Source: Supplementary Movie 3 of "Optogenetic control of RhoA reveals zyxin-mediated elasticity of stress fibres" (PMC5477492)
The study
The authors use light to switch on the small GTPase RhoA in a chosen part of a living cell, and study how the actin and myosin cytoskeleton and the cell's contractile forces respond. Blue/violet light (405 nm) brings a cytosolic protein carrying the active domain of LARG, a RhoA-specific activator, to the plasma membrane in the lit area; recruitment is reversible once the light is off.

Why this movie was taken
It is part of the basic testing of the tool, looking at a protein downstream of RhoA. It shows one NIH 3T3 mouse fibroblast on a glass coverslip, untreated with drugs. Grey level is mApple-MLC (myosin light chain), marking myosin II. A white box marks the activation area. Single panel, confocal, one frame every 20 s for about 45 min: about 15 min before activation, 15 min with light pulses before each image, 15 min after. Clock in min:sec; scale bar 15 µm.

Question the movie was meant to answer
Does local RhoA activation affect myosin in the cell, and if so where and when?

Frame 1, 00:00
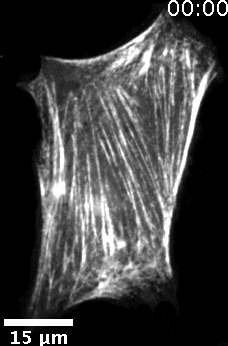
This fibroblast holds itself taut on the glass with contractile actin-myosin bundles. Myosin II motors assemble into short bipolar filaments that pull on antiparallel actin, and the bundles normally end at focal adhesions, which pass the tension to the substrate. RhoA sets this contractility: through ROCK it raises myosin light chain phosphorylation, which favours filament assembly and motor activity, and through formins such as mDia it promotes actin polymerization. Recruiting LARG's active domain to one patch of membrane should therefore test whether a local RhoA signal draws in or assembles more myosin there, and whether the effect spreads and reverses. mApple-MLC reports where myosin is, not its phosphorylation or the force it makes.

No activation box is shown yet, so this is the resting state, and the cell is already contractile. Myosin decorates many stress fibres running along the cell's long axis, with a patchy, partly beaded pattern consistent with filament clusters. Thick bundles line the inward-curved edges between anchored corners, the shape expected when line tension along the edge balances adhesion. Near both ends myosin forms a looser meshwork, and a few dense aggregates sit on or beside fibres. This uneven baseline means that any response must be judged against each region's own starting level.

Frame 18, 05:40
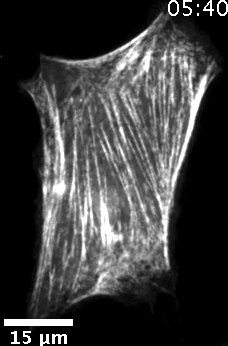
Still with no activation box, the fibroblast remodels its myosin while its overall shape changes only slowly, so contractile turnover is already under way before any light-driven RhoA. The long stress fibres and thick edge bundles mostly persist, as expected if motor pull and adhesion nearly balance. The balance is not perfect: the right edge at the waist draws in by about 0.8 µm.

The loose meshwork at the lower end changes most. Its dense patches disperse and re-form over a minute or two, and the myosin-rich zone gradually draws back from the lower right margin, leaving a myosin-poor rim. Just inside it, the brightest group of short bundles compacts, its lower ends moving roughly 2 µm inward toward the neighbouring aggregate. Contraction with inward actomyosin flow would probably explain both, though filament disassembly at the rim could contribute. At the opposite end, the fan of fibres becomes more finely and densely striped, perhaps as myosin joins existing actin bundles.

A light response must therefore exceed this spontaneous drift, especially near the ends and in the narrowing waist.

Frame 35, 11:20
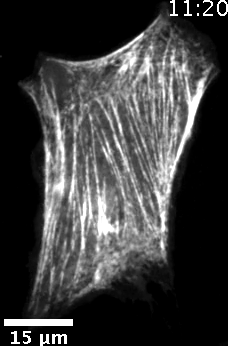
The fibroblast keeps contracting and remodelling its ends without any light input, since no activation box has appeared. At the lower end, the myosin meshwork draws further inward, widening the myosin-poor rim while faint signal persists outside it, so myosin is leaving a zone the cell still seems to occupy. The curved lower bundle also shifts inward and loses its sharp outline, and the adjacent side bundle's lower end recedes about 2 µm. The brightest bundles shorten from below and merge with the neighbouring aggregate, all gradually, at roughly 0.3-0.4 µm/min, which suggests actomyosin flow plus filament turnover.

At the opposite end, myosin also thins near the outer corner, while the central fibres' upper ends become linked by a transverse, arc-like band, perhaps actomyosin swept inward. The dense aggregate beside the left fibres dims as most long fibres persist, so myosin is probably being redistributed, though no single source or destination can be traced. This directional drift is the baseline for activation.

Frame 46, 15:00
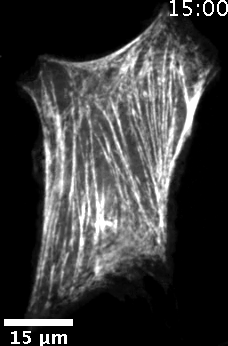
The fibroblast ends its unstimulated period still exchanging myosin between structures, while its main tension-bearing bundles hold. The right edge at the waist keeps creeping inward at about 0.15 µm/min, so slow narrowing there does not need added RhoA. No activation box has appeared, so this is still baseline.

The brightest myosin aggregate gradually loses its broad triangular body, leaving a thin crossbar beside the long fibres. Myosin-rich strands below it become more continuous toward the lower margin. Clusters may be dispersing or being incorporated into neighbouring bundles, but the images cannot show transfer directly. The dense patch beside the left fibres also fades almost completely, so such accumulations can dissolve within minutes without added RhoA input.

The lower meshwork's withdrawal slows, perhaps as adhesion or stiffer bundles resist the pull. Near the upper right edge, a fibre now joins the thick edge bundle in a clearer Y, with less myosin between them, consistent with fibres coalescing under tension. The transverse band noted earlier has become diffuse, so it was probably transient.

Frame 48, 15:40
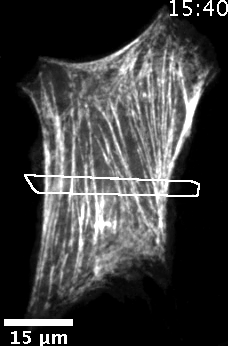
RhoA activation has begun, but the fibroblast's myosin has not visibly responded yet. The activation box, first present at 15:20, crosses the cell's full waist as a strip about 4 µm tall, so LARG should be recruited to membrane along the middle of nearly all the long stress fibres, away from most of their ends. Within the strip these fibres keep their spacing and myosin pattern, with no accumulation beyond ordinary frame-to-frame variation. The fibre fan, thick edge bundles and lower meshwork also hold their arrangement.

This first 20-40 s therefore gives no sign of an immediate myosin jump or cell-wide collapse. LARG recruitment and RhoA loading may already be under way, but neither is imaged here. Signalling through ROCK, light chain phosphorylation and filament assembly probably needs longer to shift myosin detectably, and extra motor activity on existing filaments could raise tension without changing mApple-MLC. The bright aggregate several micrometres below the strip predates the light, so it is not a response.

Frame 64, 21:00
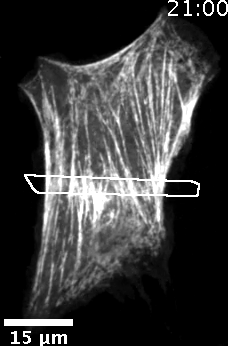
The fibroblast now contracts toward the lit strip from both sides and concentrates myosin there, so a local response probably begins within about the first minute of light. On the central fibres in the strip, myosin leaves its baseline range by 16:00-16:20, is roughly 15% up by 17:20, and then climbs faster. Myosin also builds where the fan converges at the right edge, and the left edge bundle in the strip gains about a third.

Much of this gain is probably transport. Above the strip, the central and right fibres, nearly still along their length before light, now flow down toward it; averaged across the cell the speed reaches about 0.3 µm/min. Below it, inward movement speeds up from 0.1-0.2 to about 0.3 µm/min, carrying the pre-existing aggregate up by about 2.5 µm while myosin thins behind it. The new flow from above cannot be a continuation of the lower end's earlier drift. ROCK-driven contraction in the strip could shorten those fibre segments and drag in less contractile neighbours, with local filament assembly contributing; mApple-MLC cannot separate the two. The cell's overall outline changes little.

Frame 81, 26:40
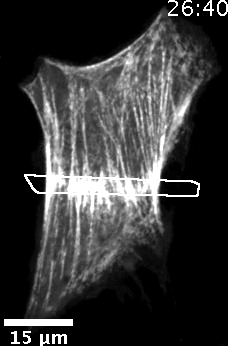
The fibroblast now builds a nearly continuous myosin band across its waist, closely centred on the lit strip, which spontaneous drift alone would not explain. Fibre segments keep flowing into the strip from both sides at about 0.2-0.4 µm/min, and the old aggregate moves up with them until about 24:00, then merges. The left edge bundle, rising since early in the light period, keeps filling until it saturates near 25:00; the space between it and the central fibres fills last. No aggregate is seen moving into this bundle, so steady flow along it, filament assembly or both could supply it. Saturation hides how much is still accumulating in the brightest part.

Myosin thins both above and below the band, consistent with redistribution toward it, while the long fibres persist and dense myosin reaches only a few micrometres beyond the strip. The right edge draws in by about 1 µm at the waist, suggesting modest contraction against adhesions that still hold the ends. The Y junction on the upper right edge steadily loses myosin, through flow toward the strip or disassembly, and the lower meshwork aligns into an oblique, bundle-like arc, perhaps under increased tension.

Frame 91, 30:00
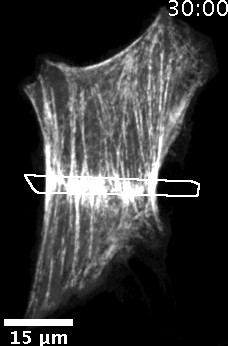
The fibroblast keeps concentrating myosin at its waist while light pulses continue, but the response is now mostly consolidation. In the right half of the strip, oblique fibre segments that were separate shorten and coalesce into a compact cluster, closing some of the dark gaps. This is probably sustained RhoA-ROCK contraction packing filaments together, with further assembly possible but hidden where the signal saturates.

The band does not advance along the long fibres, so myosin's response remains local after nearly 15 min, perhaps because activator recruitment is confined and active RhoA is short-lived. Just above it, a straight oblique fibre becomes kinked and partly broken up, suggesting uneven pull or local remodelling. The upper right edge bundle keeps dimming and splays into strands.

The upper left corner creeps inward by under 1 µm and the right waist by about 0.5 µm, so most adhesions still hold. The lower meshwork's arc continues to draw inward, a drift that began before light and cannot be credited to RhoA activation alone.

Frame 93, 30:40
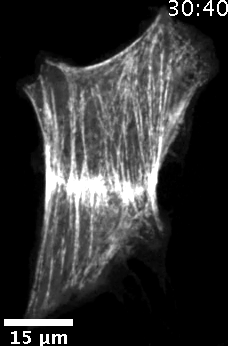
The light pulses have stopped, with the activation box gone from 30:20, but the fibroblast's myosin band has not visibly begun to disperse. With the outline removed, myosin still forms a dense, ragged band across the waist, reaching a few micrometres below the former strip. At 30:20 the whole cell, not just the band, appears about 15-20% dimmer and recovers by 30:40, so this is an imaging effect and not myosin leaving. The fibre fan, edge bundles and lower arc also hold their positions, and the indented right waist does not spring back.

Persistence this early is expected. In the authors' companion movie of the recruited activator itself, in another cell, most of the membrane signal is lost within about a minute of darkness. After LARG leaves, RhoA-GTP must still be hydrolysed, ROCK activity must fall, light chains must be dephosphorylated and filaments must disassemble. None of these steps is imaged here, so signalling may already be declining while the assembled myosin remains. Forty seconds cannot show whether the band is reversible. The useful test is whether it thins while the long fibres persist, and whether the fibres it pulled in relax outward.

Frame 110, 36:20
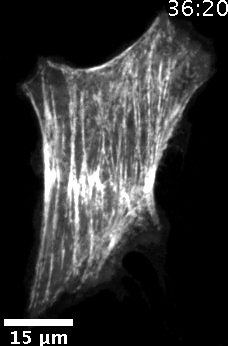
Once the light is off, the fibroblast begins to dismantle its waist myosin band and the pulled-in fibres recoil, so the accumulation depends on continued activation. The band begins to erode by about 31:40-32:40. Its right half thins first, losing about half its gain by 36:20; a gap opens beside the central cluster, which then breaks into fibre-aligned segments by 35:20-36:20. The long fibres run on through the thinning zone, so myosin is leaving bundles that survive. Falling RhoA-ROCK activity probably lets phosphatase dephosphorylate light chains and filaments disassemble.

Transport reverses too. From about 33:00, central fibre segments above the strip move back away from it, reaching roughly 0.3 µm/min and carrying the upper part of the cluster. Once contraction in the strip weakens, elastic recoil or pull from the upper cell would do this. So spreading along fibres, as well as disassembly, may thin the band. Below the strip, inward flow slows almost to rest without reversing.

Recovery is incomplete. The left edge bundles and right waist stay bright, though saturation may hide some loss, and the right waist does not spring back. Meanwhile the lower arc brightens and aligns into oblique fibres, perhaps taking up released myosin as its earlier drift slows.

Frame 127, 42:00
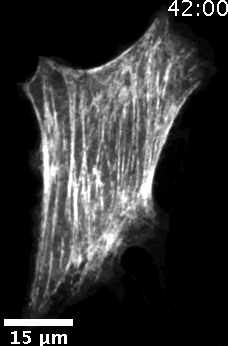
The fibroblast keeps dismantling its waist myosin in the dark while its central fibres recoil, and by about 40:00 little of the continuous band remains. Fibre segments above the former strip move away from it fastest near 37:00-38:00, at about 0.4 µm/min, then slow, having travelled 3-4 µm since the light went off. The central cluster separates into narrow strands along surviving long fibres, leaving one compact node that is carried up past the former strip's edge. Those below barely move. This one-sided recoil may mean that the upper fibres store elastic strain or stay under tension, while the lower ones have remodelled. Myosin loss here therefore probably combines filament disassembly as RhoA-ROCK activity falls with spreading along the fibres.

The inner part of the left edge accumulation also fades gradually, so this bundle lags, and the left edge eases outward by about half a micrometre. The right waist behaves differently: its densest myosin shifts about 1 µm toward the lower arc while the bundle tail below it shortens, and this edge keeps drawing in slowly. Splayed strands along the upper right edge re-gather into a smoother, brighter bundle.

The lower arc thickens and brightens, and myosin gathers near its lower left end. Released myosin may contribute, but remodelling there began before light, so the cell is not simply returning to its starting architecture.

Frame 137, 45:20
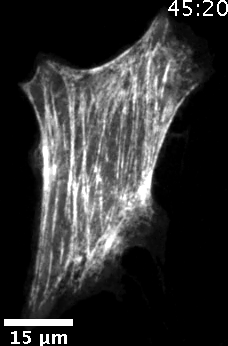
The fibroblast finishes clearing most of the light-induced myosin from its central waist, and both the loss and the fibre recoil are now slow. The last compact node shrinks and splits into beads along its fibre, while neighbouring long fibres persist. It has drifted with that fibre to just above the former strip, so it is both losing myosin and being carried. This fits filament disassembly continuing after RhoA signalling has probably fallen, alongside relaxation of the fibres.

The edges recover least. The dense right-waist patch and the outer left edge bundle remain bright, perhaps because tension there stabilises filaments. The right edge still creeps inward, so its indentation does not reverse, whereas the left edge has eased back outward by about 0.7 µm since the light went off. The lower arc sharpens into straighter oblique bundles, consistent with contractile alignment, but its inward flow has almost stopped, so it is not clearly feeding the right patch. The outer strands of the upper right corner blur into a meshwork.

Overall, myosin gathered in the strip, beginning within about a minute of light, as fibres converged from both sides. It largely dispersed from the centre over 10-15 min of darkness as the upper fibres recoiled. That supports a local, mostly reversible response, superimposed on lasting remodelling that began before light.

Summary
A fibroblast keeps itself taut because myosin II filaments pull on actin bundles anchored to the substrate. RhoA, acting through ROCK and formins, sets that pull. Before light (00:00-15:00), the cell was already contractile: long fibres persisted while aggregates formed and dissolved, the lower meshwork drew inward and the right waist narrowed slowly. The light strip is present from 15:20. Myosin in it rose beyond baseline by 16:00-16:20, and within about a minute fibre segments flowed toward it from both sides, reaching about 0.3 µm/min and carrying a pre-existing aggregate inward. By 26:40 a nearly continuous myosin band spanned the waist, while myosin thinned above and below; the band compacted until 30:00 without advancing along the fibres. Contractile transport and local filament assembly probably both contributed. After light ended at 30:20, the band began eroding at about 31:40-32:40, and from about 33:00 the central fibres above it recoiled by 3-4 µm. Below the strip, flow slowed almost to rest. The centre was mostly cleared by 40:00-45:20 while long fibres survived, consistent with falling RhoA activity, filament disassembly and relaxation. Edge bundles kept more myosin, and the lower arc continued to remodel.

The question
Yes: in this cell, local activation was followed by myosin accumulation in and within a few micrometres of the strip. The movie answers where and when clearly, but cause and mechanism only partly. Comparing 15:00 with 26:40 and 30:40 shows the new band matching the strip; 16:00-18:20 shows its onset, and 31:40 to 45:20 its dispersal, mainly from the centre. Flow that starts above the strip with light, stops after it and then reverses argues strongly against spontaneous drift, which came mainly from the lower end. Myosin in the upper cell was steady before light, fell during it and levelled off afterwards, which favours redistribution over bleaching. A companion myosin movie of another cell also shows flow converging on its lit strip. However, there is no light-only or recruitment-dead control here, and saturation hides the peak. mApple-MLC shows neither RhoA activity, phosphorylation nor force.

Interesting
1. Recoil was one-sided: fibres above the strip moved back out in the dark, those below merely stopped. The upper fibres may store elastic strain (single stress fibres are known to be viscoelastic [PMC4812326]) or be pulled by remaining myosin, while the lower ones remodelled. I am confident of the movement, not the cause. Laser cutting above and below, or blocking myosin at light-off, would separate passive recoil from active pull.

2. Myosin cleared from central fibres but persisted at the right waist and in the outer left bundle (45:20), perhaps because tension there stabilises filaments. The difference is clear; the cause is uncertain. FRAP of edge and central bundles, with cutting to release tension, would test this.

3. The right waist never sprang back. It moved in by about 2 µm before light, nearly 3 µm during it and 1 µm afterwards, while the left edge eased outward by about 0.7 µm in the dark. Much of the narrowing therefore cannot be credited to light. Traction force and paxillin imaging, with unlit controls, would show whether adhesions had remodelled.

